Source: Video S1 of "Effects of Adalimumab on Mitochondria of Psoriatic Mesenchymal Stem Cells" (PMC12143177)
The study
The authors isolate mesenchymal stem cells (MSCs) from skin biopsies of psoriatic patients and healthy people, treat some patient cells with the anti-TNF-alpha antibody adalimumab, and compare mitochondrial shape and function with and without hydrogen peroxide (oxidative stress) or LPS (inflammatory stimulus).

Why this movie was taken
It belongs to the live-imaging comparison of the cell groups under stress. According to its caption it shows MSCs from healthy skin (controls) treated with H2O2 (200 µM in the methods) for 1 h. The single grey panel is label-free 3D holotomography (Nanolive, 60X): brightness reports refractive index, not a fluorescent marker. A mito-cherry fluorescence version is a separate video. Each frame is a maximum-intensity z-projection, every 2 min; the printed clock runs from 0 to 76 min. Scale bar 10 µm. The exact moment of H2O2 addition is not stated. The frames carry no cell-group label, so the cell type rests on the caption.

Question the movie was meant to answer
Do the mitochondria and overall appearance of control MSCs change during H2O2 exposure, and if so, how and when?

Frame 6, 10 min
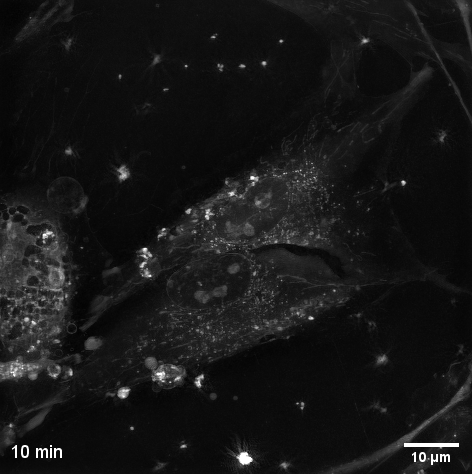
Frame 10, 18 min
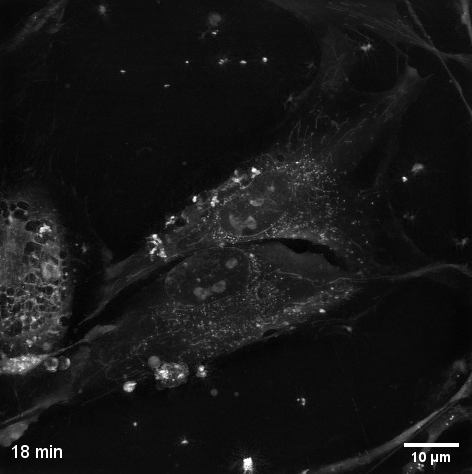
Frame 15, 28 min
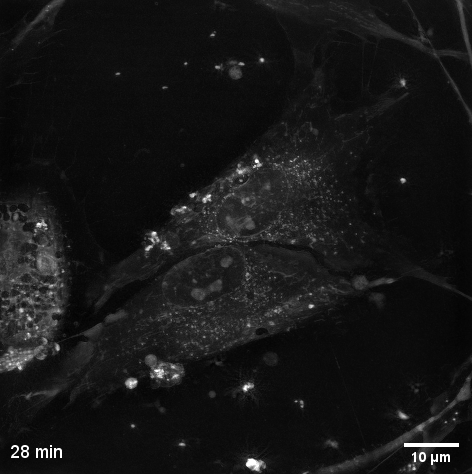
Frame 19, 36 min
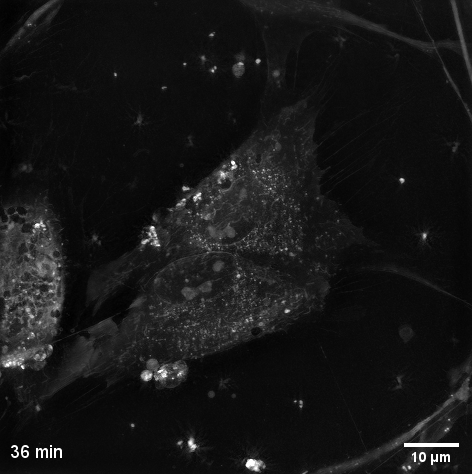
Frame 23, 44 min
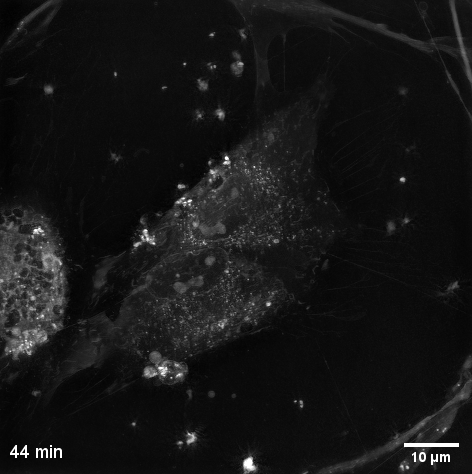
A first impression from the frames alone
Mitochondria break up in still-spread cytoplasm before the cells contract. Seen: long threads at 20 min are replaced by short rods and dots by about 24-28 min, while the main area loss comes after 28 min. According to the notes, the separate mito-cherry video shows the same step. Known: peroxide can fragment mitochondria in other cell lines. Inference: fragmentation may be upstream of contraction (energy, calcium, local oxidants), or both may follow one signal with different delays.

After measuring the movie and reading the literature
Mitochondria fragment before most cell shrinkage, not all
In one dish with two healthy skin stem cells exposed to hydrogen peroxide, thread-like mitochondria broke into short pieces within about four minutes, before most of the loss of spread area, but the first edge and tail movements of one of the two cells came slightly earlier.

What cannot be tested comes first. The paper has no vehicle or light-only movie, no recorded addition time and no Drp1 or ROCK block, so nothing here shows that fission causes contraction.

What is seen: in S2, the mito-cherry companion with the same two cells, mitochondria are long at 20 min and in short pieces by 24 min. Pooled mean piece length falls from 7.4 to 3.8 um and stays low. Per cell, the drop is outside the earlier range in 15 of 15 analysis settings for the upper cell but only 7 of 15 for the lower cell, which is clearer by 28 min; by eye both have broken up by 24 min. Brightness and blur tests exclude bleaching and defocus for the 24-min change; some blur follows from 28 min. In the label-free movie the change is visible by eye, but two automatic measures failed to detect it.

Most spread area is lost later. The right-hand area falls from 26-30 min depending on threshold, and the upper arms have lost about 5% at 24 min, 16% at 28 and two thirds by 36. Fission thus leads bulk contraction by about 2-8 min.

The clean order fails at the start of contraction. The lower cell's right edge region shrinks between 18 and 22 min, its right tail is hooked at 20 min and its left tail curled at 22 min, before its breakup is seen. 'Before the cells contract' therefore holds for most of the area, not for first retraction.

A handling event is likely: fixed debris jumps once between 16 and 18 min, and three other label-free movies each jump once, at 16, 18 and 26 min. I infer reagent addition. A shared oxidant signal acting on fission and adhesion is the best reading (about 55%), but the LPS cell S4 also shows a weaker, largely reversible shortening after about 20 min, so handling cannot be excluded. Patient cells given peroxide show no comparable early contraction in RI.

The paper reports the fragmentation but only as endpoints; Figs 2, 3 and 4 contain no kinetics, and contraction is not mentioned. Peroxide fragmentation at this dose (PMC6272060) and peroxide-driven contraction (PMC5348499) are both known. What remains new is a minute-scale order in two cells of one dish, with one partial counter-example: a modest timing note, not a mechanism.

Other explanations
1. Handling, medium flow, temperature or osmotic shock, alone or adding to the oxidant: about 18%. For: S4 (LPS) also shortens after 16-20 min (length-weighted 18.3 to 10.0 um, recovering to 15.8 after 100 min, threshold 10); tail hooking coincides with the frame jump and could be flow. Against: S4 change is smaller and largely reversible, and LPS itself may cause it; no contraction in S9 after a larger jump.
2. Loss of tension first, then fission: about 12%. For: lower-cell tail and edge signs at 20-22 min, with fission at 24. Against: upper cell fragments with its arms about 95% spread.
3. Fission causes contraction: about 8%. For: order against bulk area. Against: lower-cell early retraction; no perturbation test.
4. Coincidence or ordinary motility: about 4%. For: tails extend and retract before 20 min too. Against: abrupt, lasting change in the upper cell in 15 of 15 settings.
5. Phototoxicity: about 2%. Against: S4 keeps long mitochondria at 136 min (Methods describe one acquisition scheme); no true light-only control.
6. Defocus or bleaching: about 1% for the 24-min change; blur from 28 min on is real.

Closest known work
Nearest opened: PMC6272060, 200-400 uM H2O2 fragments mitochondria in H9c2 and 143B cells with OPA1/OMA1 involvement; same dose and outcome, but fixed cells, no timing against shape.
PMC12143177 (source, opened): same cells and fragmentation, endpoints only.
PMC5348499 (opened): H2O2 causes contraction and neurite retraction in PC12 cells and neurons via caspase-3/ROCK1/myosin IIA; 12 h treatment in the passages read, no mitochondrial timing.
PMC5682686 (passages opened): c-Abl/Drp1 fragmentation under oxidative stress in neurons; morphology from fixed cells.
Abstracts only: PMC3407799, PMC9194559 and PMC12972520 (RhoA/ROCK and Drp1), PMC10550287 (Mfn2, calcium, RhoA).
Left as new: only the minute-scale order in skin MSCs, in 2 cells of one dish, with a partial counter-example in one of them.

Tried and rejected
RI thread length: Hessian ridge showed no step; oriented filter showed no step and also failed on S2 arms, its positive control. Neither counts for or against. Whole-mask areas at thresholds 18-20 jump when neighbouring lamellae join the mask, so region areas without connectivity were added; the tail region is contaminated by floating debris at 24-28 min and was not used. My first claim that both cells step measurably in the same interval was dropped after the per-cell test (7 of 15 settings in the lower cell). My first claim that S4 shows no change was replaced. Searches match titles and abstracts only and found no report of this order in MSCs.

